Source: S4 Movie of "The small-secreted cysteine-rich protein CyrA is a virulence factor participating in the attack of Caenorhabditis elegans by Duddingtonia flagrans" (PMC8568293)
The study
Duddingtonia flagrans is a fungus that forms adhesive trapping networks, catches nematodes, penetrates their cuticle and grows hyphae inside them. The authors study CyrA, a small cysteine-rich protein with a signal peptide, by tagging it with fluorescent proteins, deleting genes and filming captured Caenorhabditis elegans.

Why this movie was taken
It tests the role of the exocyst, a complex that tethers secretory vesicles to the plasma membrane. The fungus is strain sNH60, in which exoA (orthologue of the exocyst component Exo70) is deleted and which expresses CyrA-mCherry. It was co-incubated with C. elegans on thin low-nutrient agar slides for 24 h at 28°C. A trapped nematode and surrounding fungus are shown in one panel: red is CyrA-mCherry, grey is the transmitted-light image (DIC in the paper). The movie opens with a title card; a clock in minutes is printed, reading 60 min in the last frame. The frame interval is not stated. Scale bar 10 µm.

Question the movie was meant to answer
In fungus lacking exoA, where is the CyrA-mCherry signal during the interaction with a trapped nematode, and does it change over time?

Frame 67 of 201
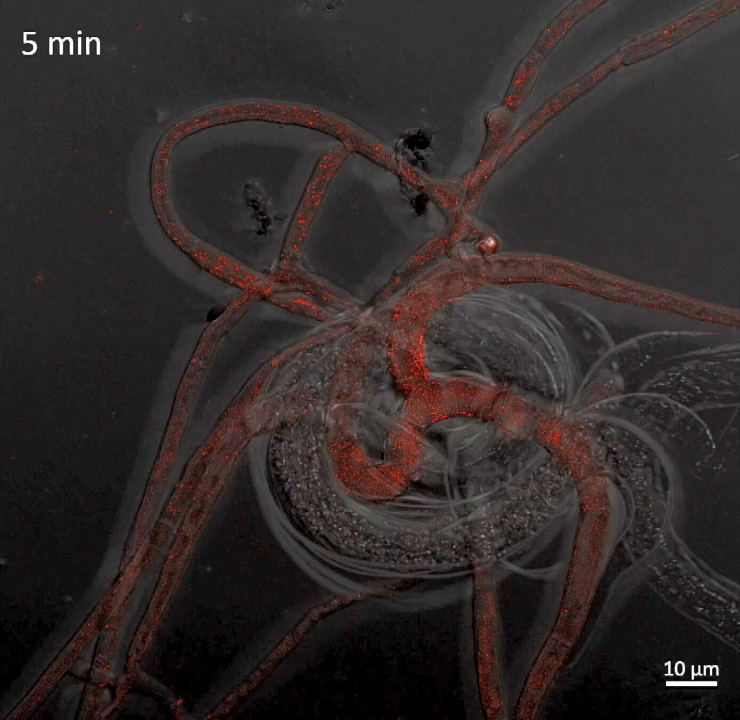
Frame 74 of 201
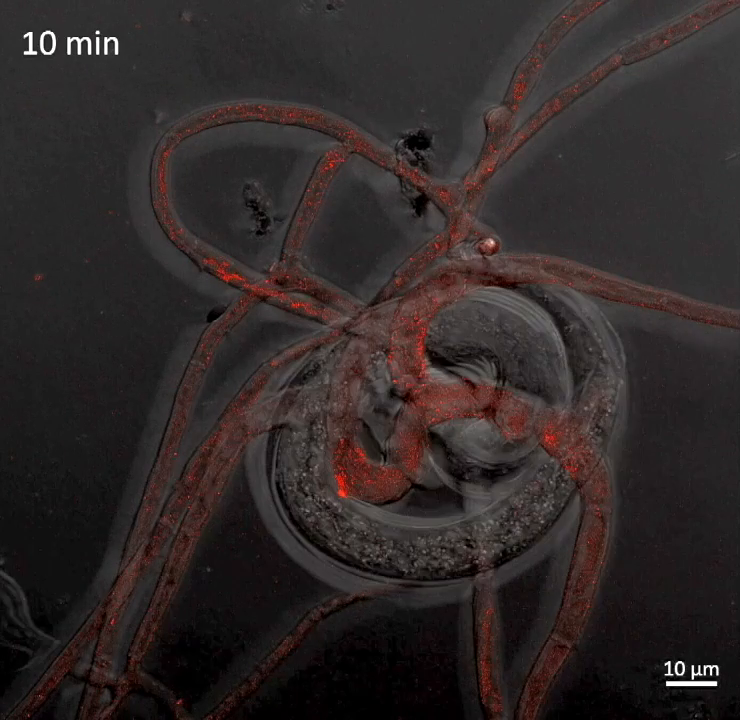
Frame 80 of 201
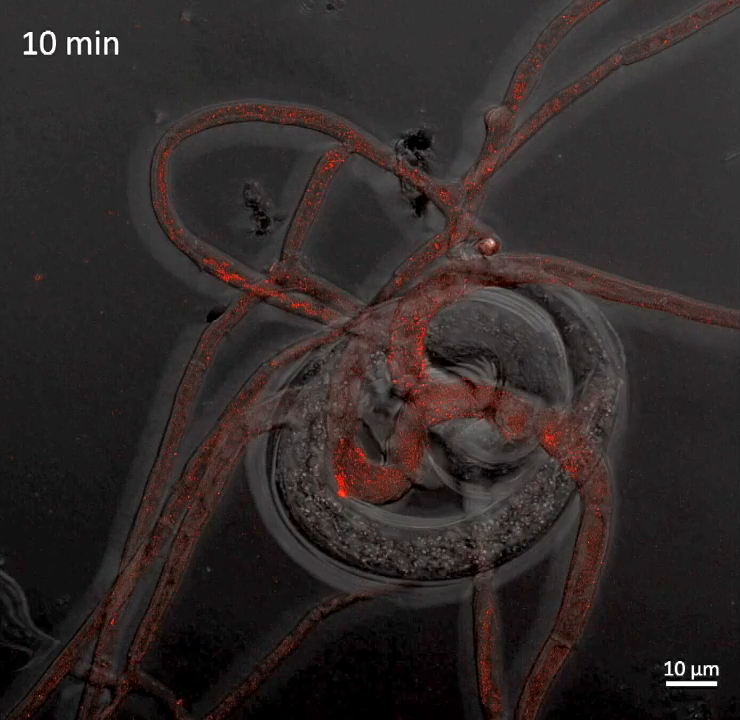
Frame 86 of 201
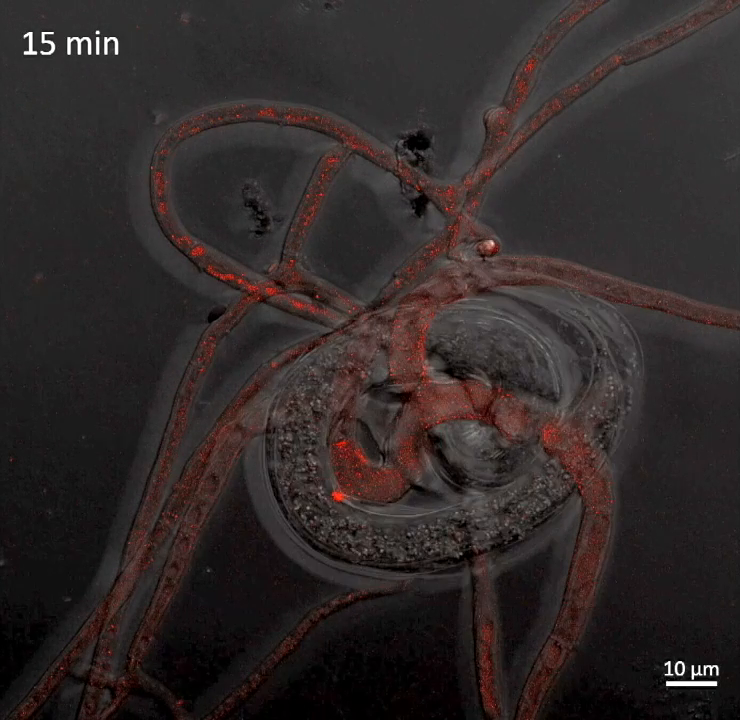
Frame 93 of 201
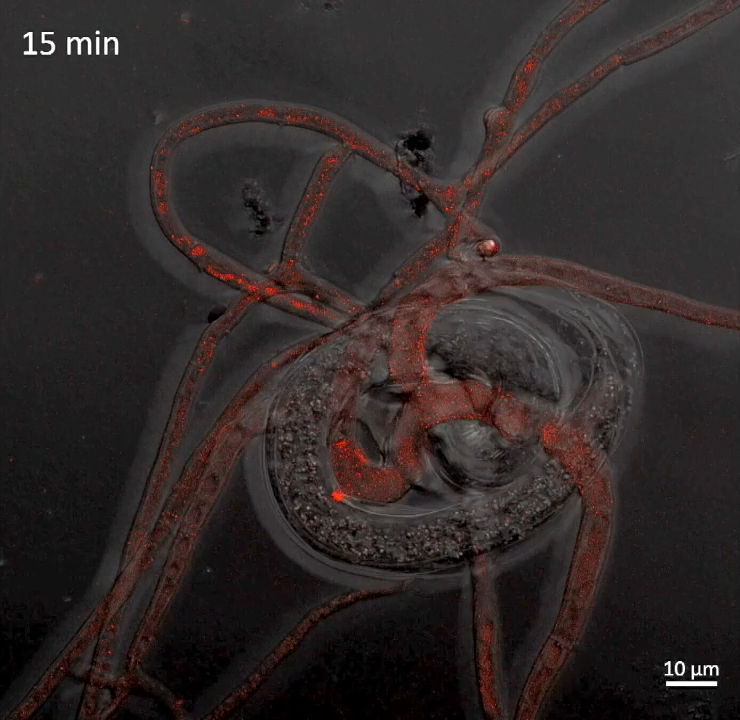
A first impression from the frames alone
CyrA gathers into one spot at the future entry site about 10 min before a bulb is visible, without ExoA. Seen: this corner was unremarkable at 0 and 5 min. It holds an elongated bright patch at 10 min and a compact spot about 2 µm across at 15 min, and an outgrowth appears there at 20–25 min. The background describes the exocyst as the vesicle tether, so the simple expectation is scattered CyrA in this strain. Inference: the fungus marks and focuses an entry site by a route that does not strictly need ExoA, such as residual exocyst, polarisome or cytoskeletal delivery. The spot may therefore report early polarity for penetration rather than CyrA release into the prey.

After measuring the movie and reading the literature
Virulence protein gathers at entry site without ExoA
In the one entry event filmed in a trap fungus lacking one part of its vesicle-tethering machinery, a secreted virulence protein gathers in a bright spot 5 to 10 minutes before an outgrowth is seen there inside the worm; the source paper already shows and states this.

What cannot be settled comes first. This is one entry event in one worm, the only movie of the exoA-deletion strain, with no marker for exocyst, actin or membrane and no z-stack. Cause, route and repeatability are untested, and the exoA+ movies showed no matching early focus (0 of 4 bulbs), although they differ in viewing angle and microscope.

What is seen is clear. A trap branch of the mutant fungus lies curled against a captured worm. At 5 min its outer corner is ordinary (red excess 40). At 10 min it carries an elongated patch (185; 2.4 x 4.4 um) and at 15 min a compact spot (204; 2.4 x 1.8 um). The gain here between 5 and 10 min is the largest of any step anywhere in the movie, 88 against 54 for the next. The peak moves outward about 1.2 um and at 20 min opens into a small outline, the young infection bulb; drift is at most 0.6 um. Two dots remain at the neck to 60 min.

Several results narrow the claim. The five-minute step makes the lead over the visible outgrowth 5-10 min. By 15 min the spot already lies past the trap edge and may be the penetration peg. Red is clipped at both times. Bright clusters of 110-127 occur elsewhere without a bulb, so brightness alone does not mark an entry site.

The best reading is that CyrA stored in the trap gathers at the forming peg and partly stays around the pore. The ring is inferred: Fig 3A shows a wild-type ring at the entry pore, and two dots could be its section. ExoA was not strictly needed in this event, but ExoA is one exocyst subunit, so independence from the exocyst does not follow. Nothing tests whether the spot reports polarity or release.

The paper already contains the finding. Its text says CyrA accumulated at the infection site after 10 minutes but did not load the bulb; Fig 5F prints this event with a star, Fig 5E shows the same worm, and the Discussion says stored protein shifts to the penetration site. The nearest other paper opened shows NipA gathering in one spot and then a ring in the same fungus.

What remains is a suggestion that focusing and bulb loading are separable steps. The figure implies it, one event supports it, and interest is low.

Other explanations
1) The spot is the peg or nascent bulb and not an earlier mark. FOR: at 15 min it lies beyond the trap edge and becomes the 20 min outline. AGAINST: at 10 min the patch is elongated and on the trap side. About 0.6 for 15 min, 0.25 for 10 min. 2) A stored cluster came into focus or was shifted by the struggling worm. FOR: clusters of 110-127 appear elsewhere, the worm moves between 5 and 10 min, no z data. AGAINST: strongest gain in the movie, exactly where the bulb arises, persists at the neck. About 0.15. 3) Debris or autofluorescence. FOR: S3 has a static bright spot near a trap (135-173 for nearly the whole movie). AGAINST: this one changes shape and becomes the bulb outline. Below 0.05. 4) Residual exocyst without ExoA, versus actin or polarisome delivery: untested, cannot be separated. 5) Polarity mark and not CyrA release: untested; CyrA is a cargo and no polarity or membrane marker is present.

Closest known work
Nearest is the source, PMC8568293 (opened): same movie, strain and event, stated and printed; left as new is only the explicit wording that focusing and bulb loading may be separable, which its figure implies. PMC11237121 (opened): NipA in the same fungus gathers in one spot, then a pore-like ring, at the contact site; different effector, exoA not deleted. PMC13679648 (opened): A. oligospora, actin and septin ring at the base of the infection bulb; no CyrA or exocyst match in the passages returned. PMC12377627 (opened): CyrA-mCherry in the bulb used as marker of penetration. PMC11808454 (opened): rice blast review, septin ring confines exocyst at the appressorium base; a plant pathogen. PMC11767214 and PMC5053420 seen only as search results.

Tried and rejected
Repeated frames: yes, 12-fold, two independent points. Drift: too small. Clipping: present, peak values are lower limits. Specificity: largest gain in S4, but other clusters of 110-127 exist without bulbs. Pre-bulb focus in exoA+ movies: the measure follows bulb filling (S3 region maximum 22-31 early, 40 at first rise, to 185; S1 bulb A 11 to 117) but finds no sharp earlier focus; S1 bulb B is 36-50 well before 40 min and rises slowly, so its start is unclear. Whole-field gain test in S2 and S3: dominated by moving autofluorescent worms near the edges (S2 gains 17-92, S3 13-94), inconclusive, not used as a negative. Against the paper's wording: red in the bulb/hypha region rises from 0.12-0.16 of trap level at 25-30 min to 0.72 at 60 min, diffuse, although the legend says the fusion is 'not visible'; autofluorescence, cleaved tag or overlying trap signal not separated.

